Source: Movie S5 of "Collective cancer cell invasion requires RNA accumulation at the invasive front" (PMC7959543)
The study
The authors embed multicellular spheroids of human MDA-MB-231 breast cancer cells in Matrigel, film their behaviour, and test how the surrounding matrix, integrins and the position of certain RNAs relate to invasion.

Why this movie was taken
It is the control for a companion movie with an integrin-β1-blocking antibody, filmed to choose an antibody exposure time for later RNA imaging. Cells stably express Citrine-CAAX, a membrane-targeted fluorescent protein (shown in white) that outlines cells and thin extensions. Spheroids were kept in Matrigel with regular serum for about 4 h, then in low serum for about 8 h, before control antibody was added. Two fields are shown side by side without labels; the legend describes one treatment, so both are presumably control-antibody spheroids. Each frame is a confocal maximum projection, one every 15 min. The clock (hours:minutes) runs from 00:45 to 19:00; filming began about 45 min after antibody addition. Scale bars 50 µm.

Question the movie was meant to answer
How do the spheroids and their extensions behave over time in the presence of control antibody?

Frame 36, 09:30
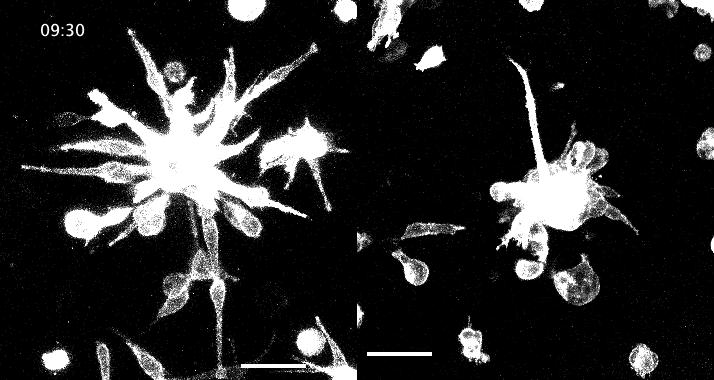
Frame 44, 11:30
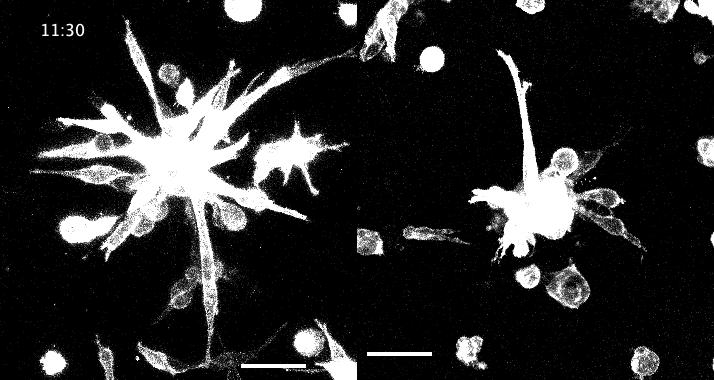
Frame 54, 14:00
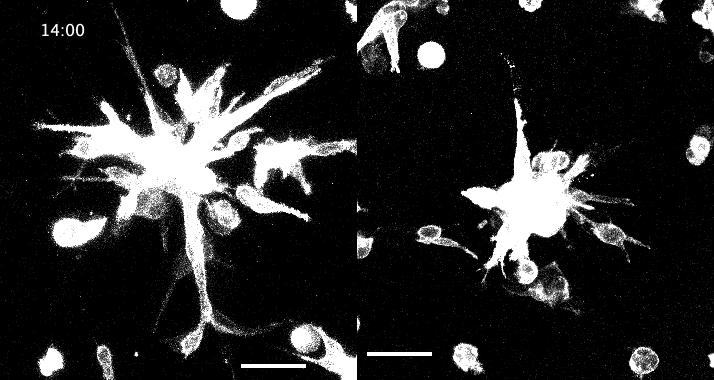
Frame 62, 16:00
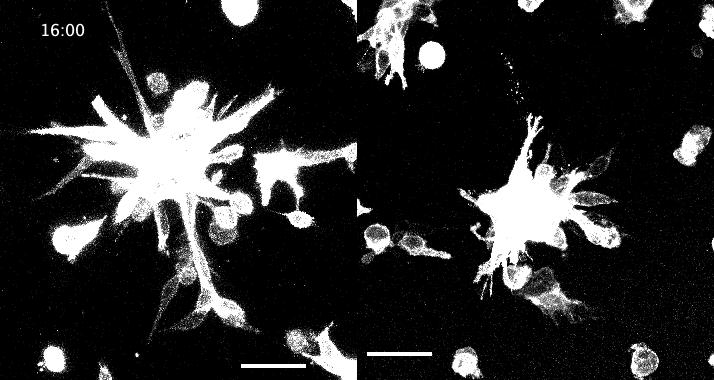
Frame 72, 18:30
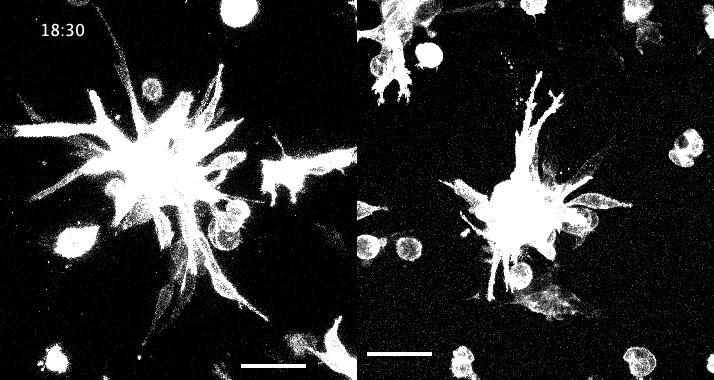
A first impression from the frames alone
A cell rounds and very probably divides in the matrix while keeping its leading process as a thread that refills. Frames: the spindle rounds at 12:15–12:30 with its process thinned to a beaded thread. It shows two lobes with dark, probably nuclear, centres by 13:00, then the thread thickens again. Established: retraction fibres can preserve interphase shape information through mitosis in flat culture. Inference: an invading cell may hand its anchored track to one daughter and so resume invasion without building a new front. Whether RNAs or microtubules remain in the thread is unknown and bears directly on the study's topic.

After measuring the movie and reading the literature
Dividing invasive cell briefly reuses its old arm
In one cancer cell at the edge of a tumour ball, a long arm shrank to a hair-thin thread while the cell rounded and very probably divided, then thickened again within about 45 minutes, but was withdrawn an hour or two later.

First, what could not be tested: there is no chromatin, tubulin or RNA label and only projections, so division is inferred, the owner of the refilled process is uncertain, and the thread's contents and any guiding role are unknown. The one functional test available, following the process further, came out against the reader's idea.

The observation itself is real, in one cell. In the left-hand spheroid of Movie S5 an elongated cell shortens its leading process, is a sphere for two frames (12:15-12:30) and leaves a beaded thread about 42 um long. Mean visible width falls from about 6 px to 0.35 px, returns to 2.2 px at 12:45, peaks at 4.35 px at 13:15 and settles at 2.7-2.9 px; the tip stays within about 4 px from 12:00 to 13:15. Refilling is thus partial. Duplicated frames, saturation and drift do not explain it.

Division is very probable. At 12:45 the sphere is a blebbing body with two lobes and two dark centres. A clearer event lower in the field, a sphere at 03:45-04:00 and two touching cells at 04:15, follows the same timing.

Counting matters. Of three rounding spindles with processes that I followed in S5, two kept a process through rounding. Only the reported cell thinned to a beaded thread and refilled; the lower spindle's upper process thinned modestly and its daughters stayed on the old processes. The third withdrew its forked processes at about 15:15; whether it divided, and whether a process seen there at 17:00 belongs to it, is unclear. No clear repeat was found in S3 or S4, where saturation and integrin block limit the search.

The proposal that the inherited track lets a daughter resume invasion is not supported here. The process shortens from 14:00, is gone by about 15:00, and never regains its 10:30 length. It runs into the two-lobed body at 12:45-13:00, but later joins the side of the mass where a paler neighbour lay, while the upper daughter grows a separate tip.

The source paper does not report division in these movies; Fig. S5 and the text use S5 to choose an antibody time. Daughters respreading along retraction fibres is established in flat culture, and MDA-MB-231 cells can divide while elongated in collagen. What is left is one well-resolved instance in an invading spheroid, a new case of a known kind. A chromatin label with a protrusion-localized RNA, counted over many divisions, would decide whether it matters.

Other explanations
(1) A neighbour, not a daughter, fills the track (about 15%). FOR: a paler cell lies beneath the rounding cell at 11:30-12:30, and from 13:30 the process joins the lower side of the crowded mass while the upper daughter makes its own tip. AGAINST: at 12:45-13:00 the thickened thread runs into the two-lobed body. Overlap in projection prevents a decision. (2) Rounding and respreading without division, or death (about 8-10%). FOR: no chromatin marker. AGAINST: two dark centres, blebbing, brief sphere, matched sequence in the lower spindle. (3) Display or focus artefact (under 5%): the body stays sharp and neighbouring processes keep their brightness while the thread fades. (4) The thickening is the crossing process of the cell above. AGAINST: refilling starts at 12:45, the crossing thread appears at 13:15 and runs at a steep angle. FOR: it may add to the 13:15 value and does confuse tracking after about 14:00.

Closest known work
Nearest opened: PMC7614879 (passages): retraction fibres are a memory of interphase shape and daughters respread along them to reoccupy the mother's footprint. Same: the thread-then-refill sequence. Differs: mainly flat MCF10A cultures; oncogenic Ras severs the fibres there, whereas MDA-MB-231 is RAS-mutant (established knowledge) and a thread persists here. PMC4872764 (passages): over 25% of MDA-MB-231 cells in collagen divide while elongated and the division axis follows the long axis. Same line and 3D; differs in that the body here rounds fully, and refilling was not in the passages read. PMC7887597 (passages): cancer-cell mitosis in collagen; cites a 3T3/fibrin study of cells dividing with long thin protrusions, whose primary paper I could not find. PMC7619237 (passages): endothelial tip cells that keep protrusions through mitosis and do not round fully. Left as new: one resolved instance of thread and partial refilling at the edge of an invading Matrigel spheroid.

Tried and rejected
Automatic tip tracking after frame 54 (crossing thread). Right-field cell that rounds at 11:45-12:30 and looks like two by about 13:15: no long process, so no test. Left-field pair at 13:30-14:15: a strand seems to split without a visible sphere. Right-field rounding near 07:00: ambiguous. S3: strands become two bodies in line near 13:30-14:00, but saturation hides any rounding. S4: widespread rounding and retraction under integrin block, so it is no division control; a few bodies may be dividing but were not resolved. The first version of this report called the lower spindle a full second example; its upper process only thins from about 4-6 to 2-4 px and never becomes a beaded thread, so it repeats retention, not thread-and-refill. It also said that no cell refills the third spindle's processes; a thin process appears there at about 17:00 in a crowded area, so that is left open.

